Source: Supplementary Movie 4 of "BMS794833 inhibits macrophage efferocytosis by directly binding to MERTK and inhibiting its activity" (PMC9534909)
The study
The authors set up a live-imaging assay for efferocytosis, the engulfment of dying cells by macrophages, using macrophages derived from human monocyte cell lines. They use it to test inhibitors of the receptor kinase MERTK.

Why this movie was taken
It belongs to the basic description of the assay, which compares viable and cisplatin-killed Jurkat cells as targets. Here U-937 monocytes (50,000 per well, 96-well plate) were differentiated with 100 nM PMA for 2 days, then cocultured with viable human Jurkat cells stained with pHrodo-SE (the protocol adds 200,000 per well). The dye is colourless at neutral pH and fluoresces red in acidic surroundings (about pH 5-6), such as inside a macrophage that has swallowed a stained cell. Single panel, bright field merged with the red channel. The stated imaging is every 1 h for 24 h; the file has 26 frames. No clock or scale bar is visible in the first and last frames.

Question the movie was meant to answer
Is there any red signal over the coculture, where and when, and how do the cells' appearance and arrangement change?

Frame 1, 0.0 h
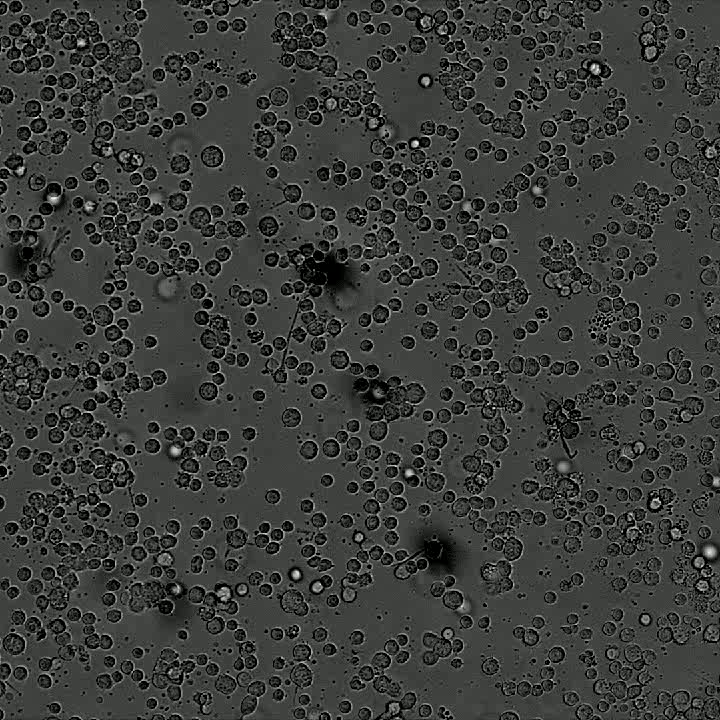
This coculture pairs an eater with a target that should not be eaten. PMA, which activates protein kinase C, has pushed the U-937 monocytes to stop dividing, adhere and become macrophage-like. Macrophages recognise dying cells largely by phosphatidylserine exposed on their surface; MERTK senses it through the bridging proteins Gas6 and protein S, then helps drive actin-based engulfment. The phagosome then acidifies as it matures. Viable Jurkat T cells keep most phosphatidylserine on the inner leaflet and carry "don't eat me" signals such as CD47, so this coculture tests how much uptake occurs without deliberate killing. pHrodo, coupled to Jurkat proteins, reports arrival in an acidic compartment rather than mere contact.

At the start, no pHrodo signal is evident, so there is no detectable acidified cargo, although cells already touch. The many small, smooth, round cells are probably Jurkat, settled singly and in loose groups; the larger, grainier ones are probably macrophages, but size alone cannot assign every cell. Most macrophage candidates are still rounded, with little spreading. A few granular, fragmented-looking cells and scattered small particles suggest that some cells are already dying or damaged, a possible source of targets even in this "viable" condition.

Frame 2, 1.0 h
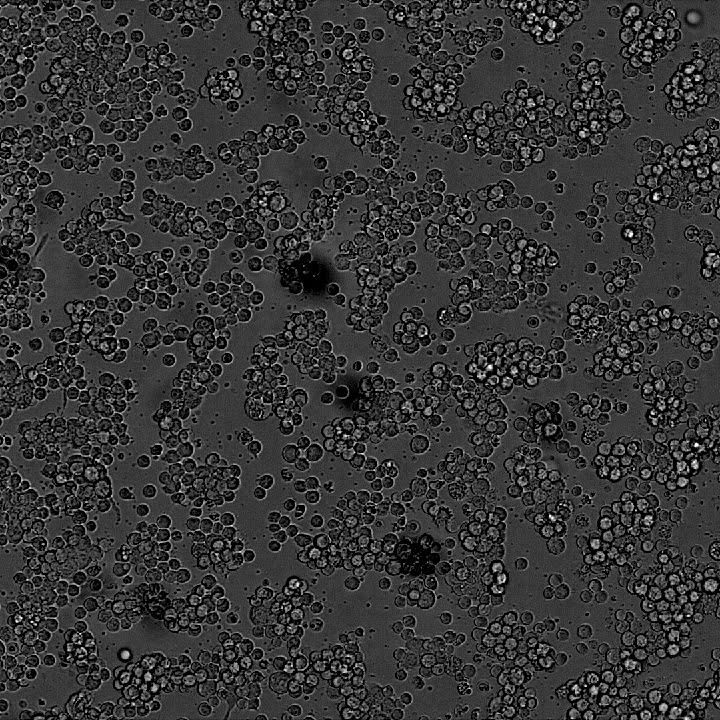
The cells have gathered into clusters within an hour, yet contact has not produced detectable acidified cargo. The singles and loose groups are now compact islands separated by cleared ground, and many islands contain overlapping, brighter cells that are probably stacked above the focal plane. Cells also look more numerous, so late-settling Jurkat cells have probably joined them.

Adhesion could hold these islands together. In other work, U-937 cells given phorbol ester form three-dimensional aggregates by themselves and need the integrin subunit CD11b to adhere (PMC3191470), so the macrophages may be a sticky part of each island. Another integrin, LFA-1, may contribute by binding ICAM-1, and residual PMA might act on the Jurkat cells too. Medium currents or plate movement could also have swept loosely settled cells together, and one hourly step cannot separate these causes.

No pHrodo signal is evident in the clusters. Since phagosomes typically acidify within tens of minutes, widespread early uptake is unlikely, although very recent or weakly acidified uptake could be missed. The larger macrophage candidates remain mostly round.

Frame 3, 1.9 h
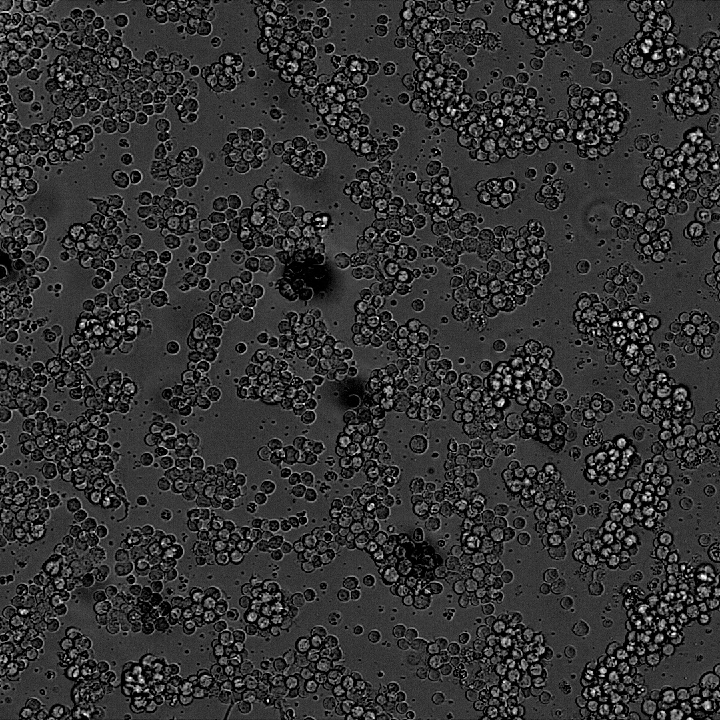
The cells keep aggregating: loose groups have contracted into tighter islands, and some neighbouring islands have joined into cords, leaving wider bare ground between them. Clusters that continue to tighten and merge over a second hour fit cell-cell adhesion better than one early disturbance, which modestly strengthens the adhesion explanation. Active crawling probably helps bring cells into contact, but hourly images cannot separate it from repeated plate movement. Some large, round, isolated cells hold their positions while smaller neighbours regroup, as expected if they are attached macrophages. The mobile cells probably include many Jurkat, but many PMA-treated U-937 cells are nearly as small and round, so the islands may well be mixed.

Still no pHrodo signal is evident, even though close contact has now lasted about an hour in many islands. Most clustered cells remain round and intact, so clustering here looks like adhesion without detectable engulfment. Some granular, fragmented-looking cells also persist outside the islands, apparently uncleared. The macrophage candidates still show little spreading.

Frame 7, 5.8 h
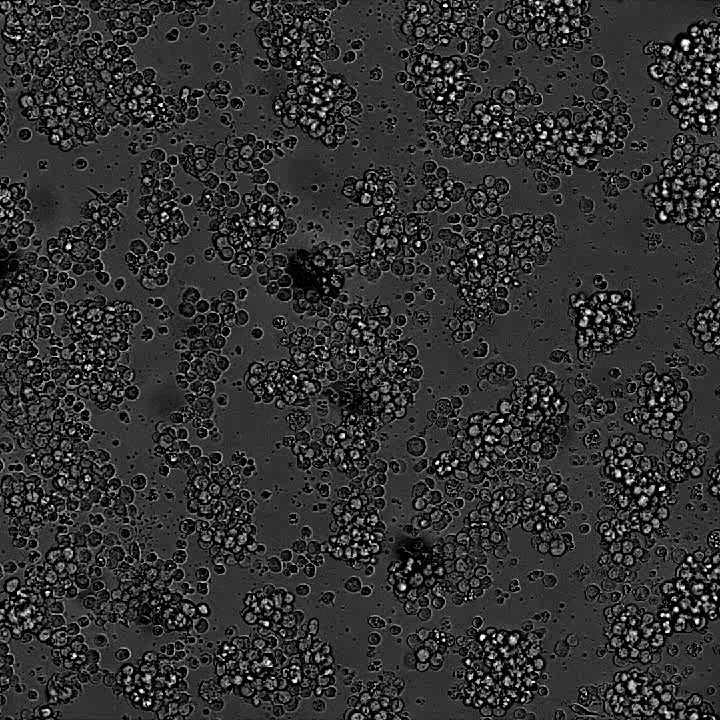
The aggregates are now behaving as cohesive masses, pulling cells into thicker, rounder mounds and breaking cords as well as joining them. One cord lost its upper part, which rounded into an isolated ball by about 3.8 h and stayed compact, while nearby islands fused or reshaped in different directions. Such local, independent rearrangement favours cell-cell adhesion plus active motility over a shared current, although the adhesion molecules remain unidentified. A large round cell beside these islands barely moves throughout, consistent with an attached macrophage, but it has not spread.

Some cells are probably dying: blebbed or granular bodies and small fragments seem more common on the cleared ground, and several clusters have rougher outlines. Crowding may contribute, but cell identity is uncertain. Despite nearly six hours of contact and this likely debris, no pHrodo signal is evident, so any uptake remains too sparse or too weakly acidified to detect.

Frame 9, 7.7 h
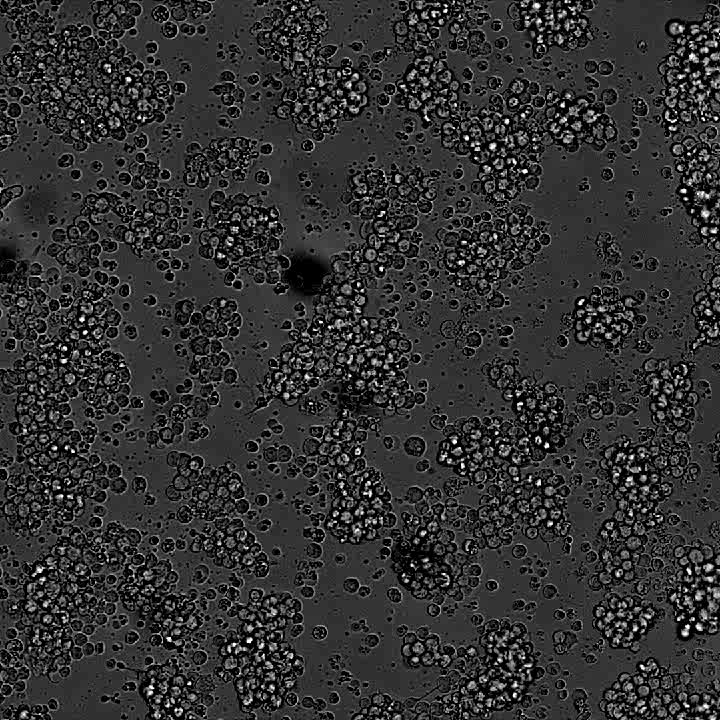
The aggregates keep remodelling, but they now exchange cells with their surroundings as well as compacting. The cord above the isolated ball held together until 6.7 h; by 7.7 h its larger part had bulged toward the neighbouring island while the other end rounded into a nearly separate mound. More single round cells now lie on the once-cleared ground, including around the ball, so some cells have probably detached. That fits reversible adhesion between motile cells, although drifting cells could contribute.

A few attached cells extend thin, branching processes, most clearly at the edge of the central aggregate, and one elongated cell has appeared at the field's border. These are probably macrophages spreading or probing by actin-driven protrusion. Similar spiky processes were already present at 5.8 h, so spreading is patchy rather than absent; the large round cell remains unspread.

No pHrodo signal is evident. A granular, fragmented-looking body beside the lower islands persists, suggesting that even probable dying material is not being cleared quickly.

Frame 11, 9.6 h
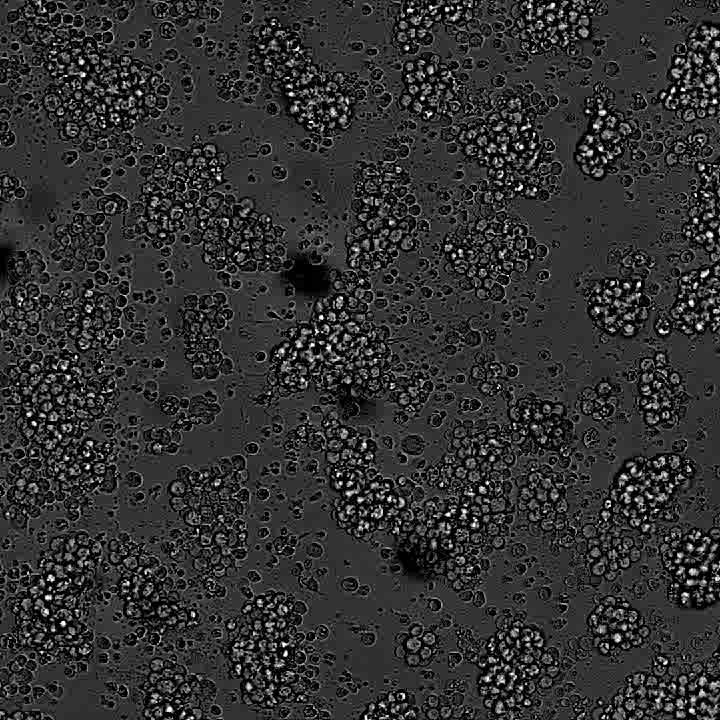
The aggregates are still sorting into separate, thicker mounds while new bridges form, so adhesion between cells remains strong but is constantly renegotiated. The mound budding from the cord above the isolated ball was free by 8.6 h, then lengthened and shifted by 9.6 h. Below the central aggregate, the lower cord bent toward the neighbouring islands, met one by 8.6 h and joined a second by 9.6 h, while the islands beside it pulled apart. Pieces this close moving in different directions again favour motility and cell-cell tension over a shared current.

Some probable macrophages keep probing. A small tapered cell at the central aggregate's edge still bears short spikes at 9.6 h, and a long branched process appeared nearby at 8.6 h. At the upper-left aggregate, an elongated cell visible since 8.6 h curves partly around a round neighbour at 9.6 h, which could be contact or attempted engulfment. The elongated border cell is no longer recognisable. The large round cell has stayed put, still unspread, but its outline is fraying on one side.

No pHrodo signal is evident, so this probing has not produced detectable acidified cargo, and the granular body beside the islands remains uncleared.

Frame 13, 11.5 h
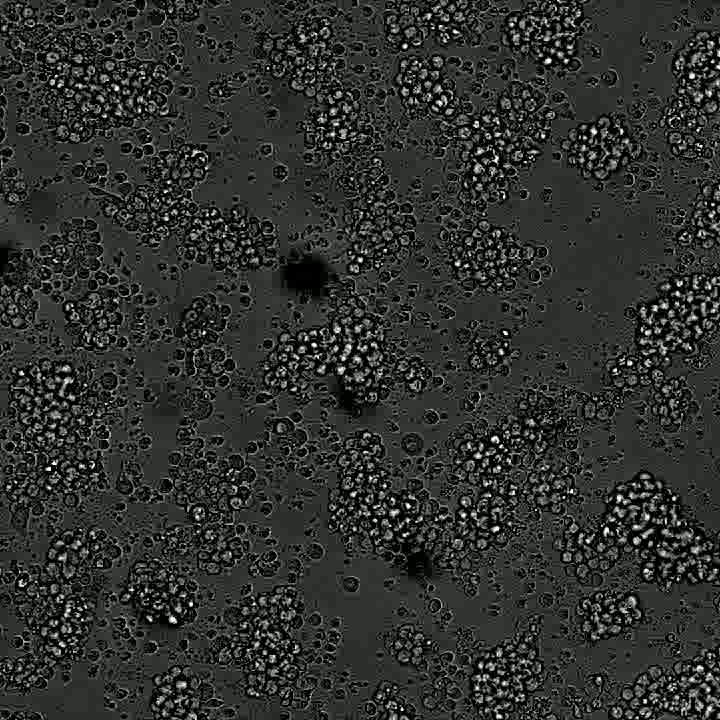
The aggregates are coarsening: neighbouring mounds make contact, then fuse into larger masses. Two pairs near the right border were touching or nearly touching at 10.6 h and joined by 11.5 h, the lower pair behind a broad shared front. A ragged cord at lower left contracted into a compact mound, while the once-smooth upper cord necked into two lobes, the lower one approaching the island beneath it. Fusion and necking together again suggest strong cohesion pulled about by motile cells, with no common direction.

One granular body beside the islands is no longer recognisable, and another, nearer the large round cell, persists as a loose patch of grains. Both could be dead cells breaking up; without pHrodo signal, engulfment is unsupported.

The elongated cell at the upper-left aggregate still extends outward, a probable macrophage probing for about three hours. The large round cell stays in place but has changed: its crisp rim gave way by 10.6 h to a dark ring around a mottled centre. It may be degenerating, though flattening or a focus change could look similar. No pHrodo signal is evident, so extensive contact still yields no detectable acidified cargo.

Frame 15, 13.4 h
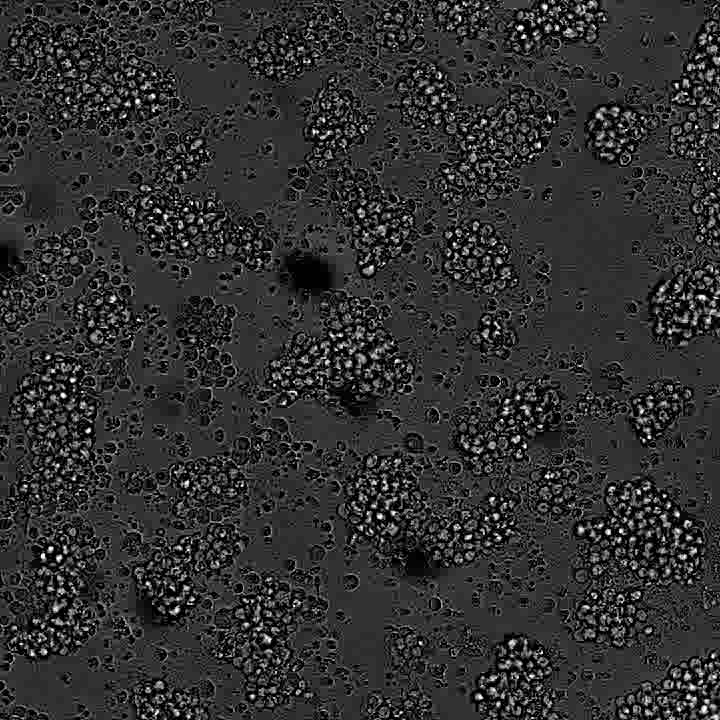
The aggregates behave much like viscous droplets: strongly joined masses round up, while weak necks snap. The large mass at the lower right border still showed its side lobe at 12.5 h and had absorbed it into a broad, rounded mound by 13.4 h, with a looser island now abutting it. Above it, a tail of smaller groups broke from the neighbouring mass by 12.5 h, then contracted into its own compact mound, so not every contact matures into fusion. The branched island between these and the central aggregate also split, its lower arm staying with the cord below. Cell-cell adhesion and cortical contractility could together create this effective tissue tension, with cell motility supplying the pulls.

The upper cord's two lobes have now parted. The elongated cell at the upper-left aggregate is no longer distinguishable, so it retracted, moved or became hidden after about three hours of probing. The large round cell remains in place and unspread, with its mottled centre. Small particles persist on the cleared ground and no pHrodo signal is evident, so detectable acidified uptake is still absent.

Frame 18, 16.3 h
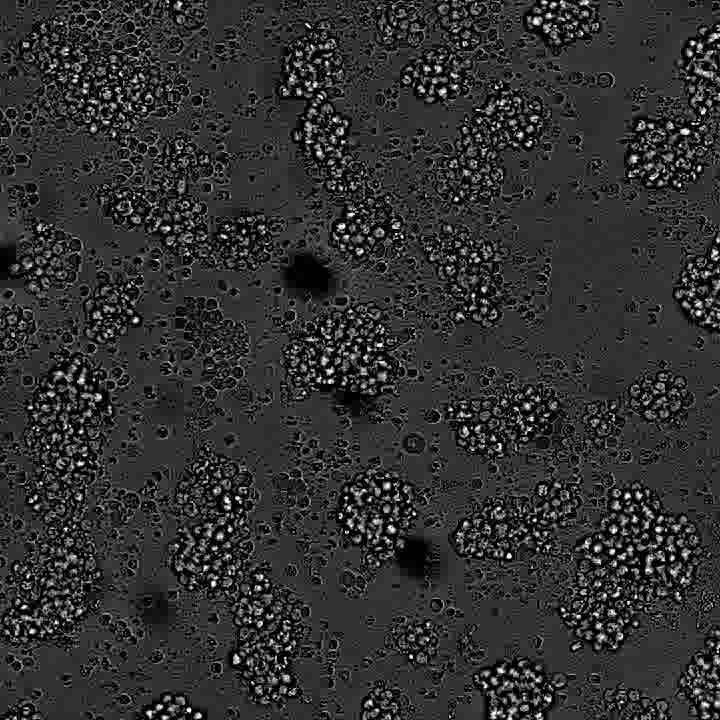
The aggregates are swapping partners: weaker bridges give way while neighbouring mounds join. In the lower left, two separate islands met by about 14.4 h, then formed a continuous chain with a third by 16.3 h. Below the central aggregate, the cord thinned by 15.4 h and parted. One piece rounded into a ball and the other joined its neighbour, as expected if cohesion and pulling forces compete. The large lower-right mass and the looser island abutting it briefly looked distinct at 14.4 h, then joined along a broad front, so abutting islands can stay apart before fusing. The central aggregate drew in its side arm and became rounder.

A flatter, darker patch left of the central aggregate stays roughly in place while mounds move around it. Its cells are probably attached to the plate, but their identity is uncertain.

The large round cell remains unspread, and no pHrodo signal is evident. Even with this repeated mixing bringing cells into new contacts, acidified uptake remains undetected.

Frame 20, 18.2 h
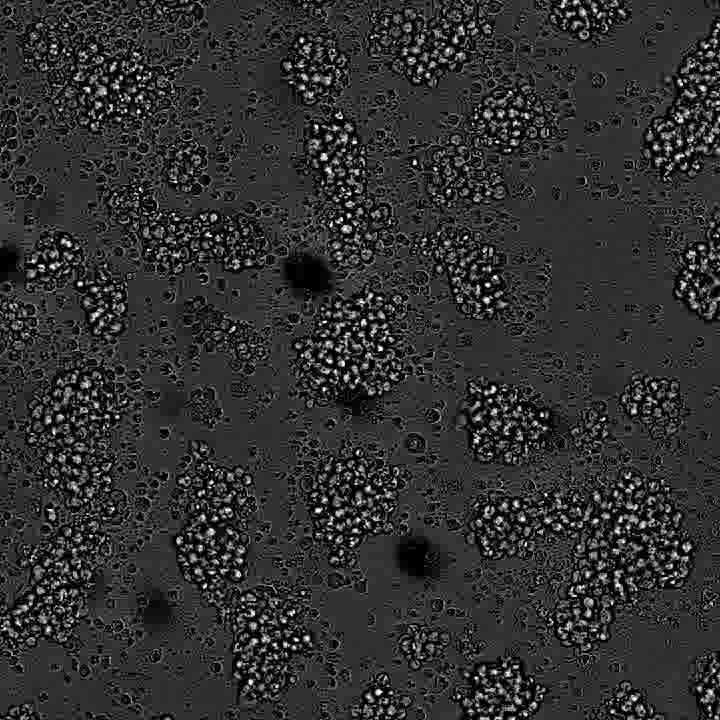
The aggregates keep trading weak links for larger joins, with no sign that this mixing leads to engulfment. The two-lobed island beside the large lower-right mass reached it by 17.3 h, and a thick bridge of cells joined them by 18.2 h. Mounds also joined at the top and upper right, while the upper cord's middle lobe parted from the ball above and fused with the island below. Elsewhere, the paired mounds at upper right pulled apart, and an elongated island right of centre compacted within an hour, then rounded. Adhesion and contractility probably still compete with motility.

The flat patch left of the central aggregate has drawn out into a band: its upper end stays at the original site while the rest leans toward the central aggregate, leaving a small group behind. Some of its cells may therefore be attached to the plate while others move.

The large round cell stays in place, unspread. No pHrodo signal is evident, so detectable acidified uptake remains absent after 18 hours of coculture.

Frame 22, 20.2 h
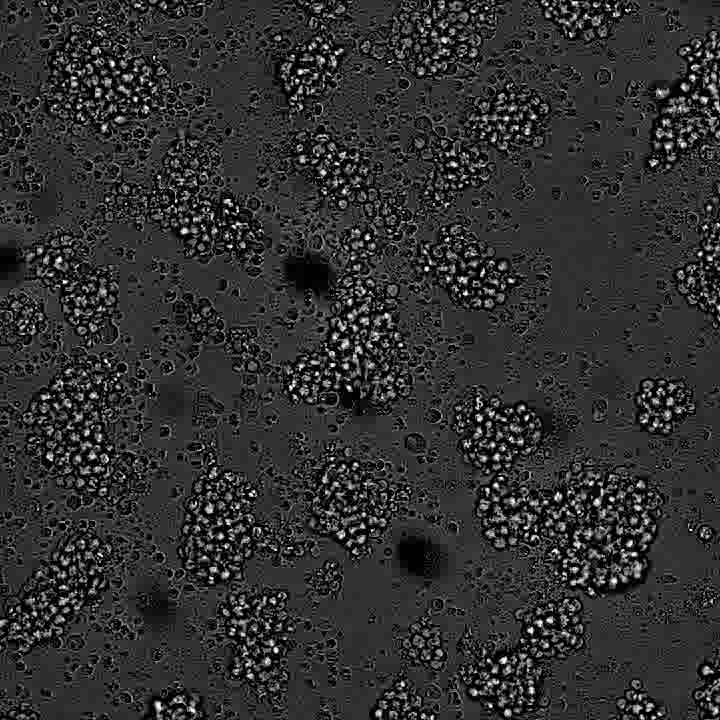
The aggregates are still pulling apart and rejoining, so even joins that looked substantial are reversible. At lower right, the two-lobed island's lower lobe broke from the large mass by 19.2 h, moved toward the mound below and met it by 20.2 h. The parent mass then rounded up while keeping its bridge to the neighbouring lobe. The chain at lower left has also parted, and the left-hand pair of lobes near it merged into one smoother mound. Cohesion and contractility probably round each piece, while motile cells stretch the links.

The central aggregate lost its round shape by 19.2 h, then extended upward and to one side. By 20.2 h a loose stream of cells nearly links it to the island above, so rounding is not a final state. The flat patch beside it has divided into small groups; one still occupies the original site, as expected if some of its cells hold to the plate while others leave.

The large round cell remains fixed and unspread. No pHrodo signal is evident, so this contact and mixing still yield no detectable acidified uptake.

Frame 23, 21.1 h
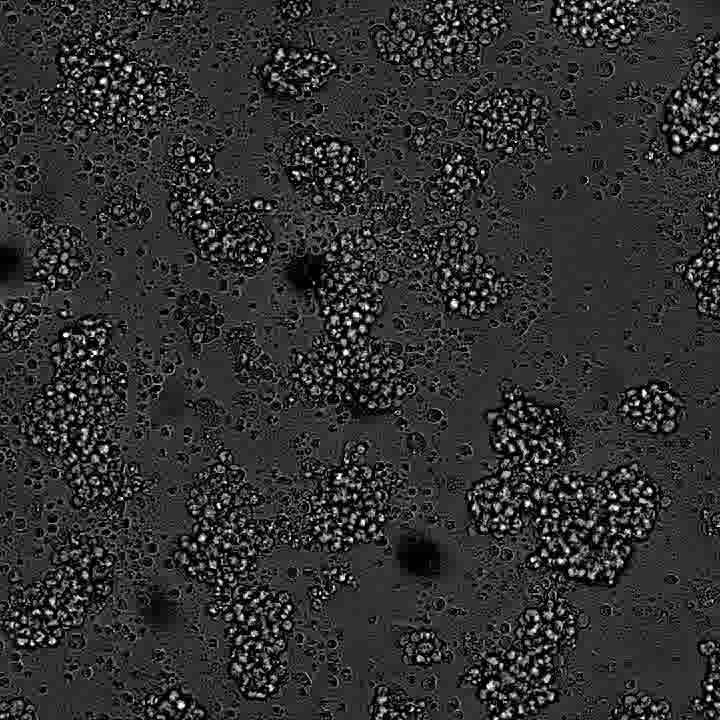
The aggregates mostly joined over this hour, with cells leaving one partner for another. The loose stream above the central aggregate has thickened into a broad column that now includes the small group above it, while the next island up has separated and rounded. At lower right, the island above the two-lobed mass moved onto it and joined along a wide contact. The parent mass, nearly round an hour ago, is now notched and lobed, so the newly joined neighbour or motile cells within it may be pulling on it. At far left, the lower mound of a pair left its partner and fused with the large mass below. Two mounds in the lower left also linked into a chain. These moves differ in direction, again favouring local adhesion and motility over a shared current.

The large round cell stays put and unspread. No pHrodo signal is evident, so even these renewed contacts bring no detectable acidified uptake by 21 hours.

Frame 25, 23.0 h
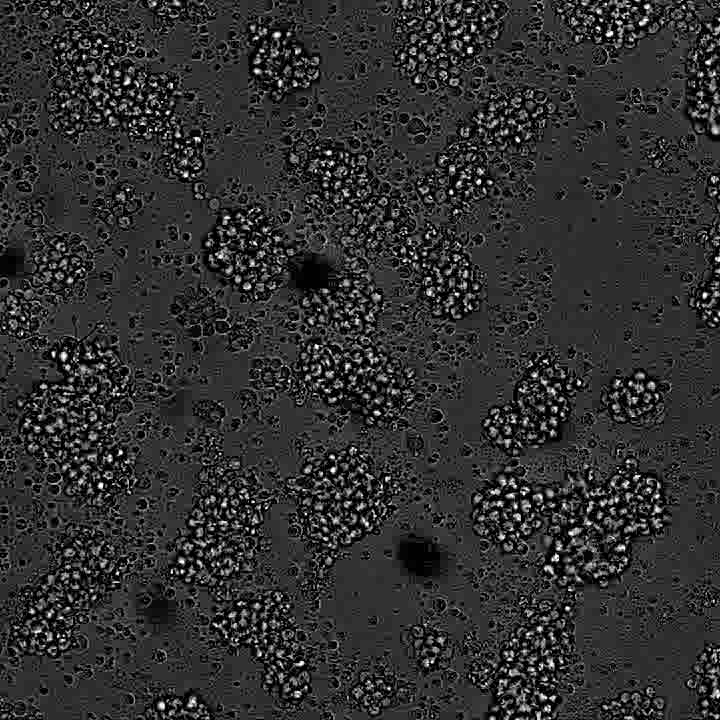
The aggregates are still breaking and remaking their links, so even a broad contact need not become a lasting fusion. The island that joined the lower-right mass by 21.1 h was drawn out on a cell-filled neck by 22.1 h, then broke free by 23.0 h. It kept a side lobe, probably the retracted neck, while the lobe it left rounded up. The column above the central aggregate likewise necked and parted, and its loose upper cells now spread between neighbouring islands. At upper left, a bent island split: its lower part lengthened, then rounded into a ball, while a small group now trails from the aggregate above. Two upper-right islands joined meanwhile. Motile cells probably stretch these links until adhesion fails, and contractility then rounds the pieces.

Fine processes project from the far-left mass, perhaps a macrophage probing. The large round cell has not moved, but since 22.1 h it has become smaller and irregular in outline; after its earlier mottling, this shrinkage makes cell death more likely than macrophage spreading. No pHrodo signal is evident, so close contact for 23 hours has produced no detectable acidified uptake.

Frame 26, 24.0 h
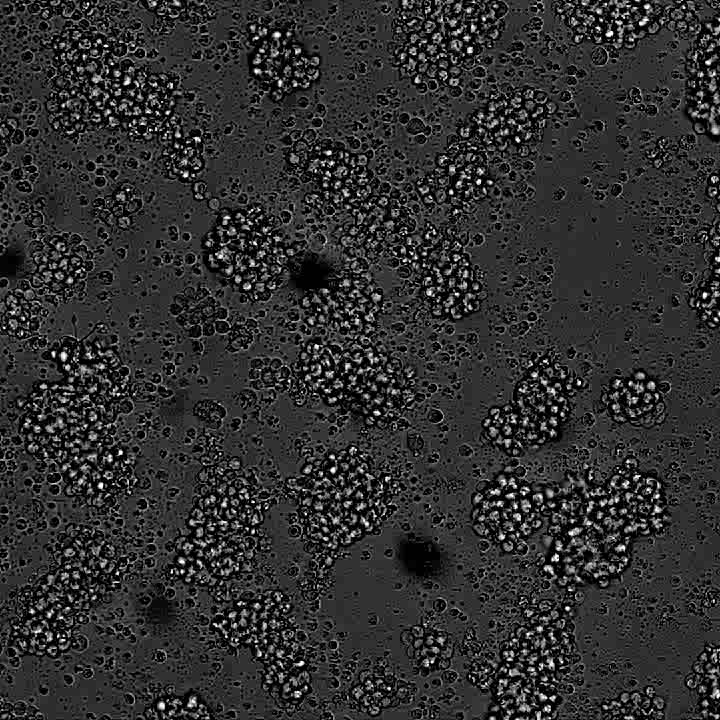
This last step shows no biological change that can be trusted. Aggregates that broke and rejoined every hour now keep their exact outlines, and even the loose single cells and the fine processes at the far-left mass stay in place. Motile cells would hardly all stop together, so this is almost certainly a repeat of the preceding image rather than arrested motility. An hourly 24 h series needs only 25 images, which fits a duplicated 26th. If so, the state I labelled 23.0 h is really the 24 h endpoint, and earlier labels run slightly early.

The coculture therefore ends as cohesive, reversible aggregates among single cells and small particles, with no evident pHrodo signal. Viable Jurkat cells thus yielded no detectable acidified uptake despite prolonged contact. In the study's companion wells, U-937 macrophages light up with cisplatin-killed Jurkat cells and with pHrodo particles, although many of them also look round. Round, unspread shape is therefore no proof of weak phagocytic capacity, and the absence of signal here fits poor recognition of viable cells as prey.

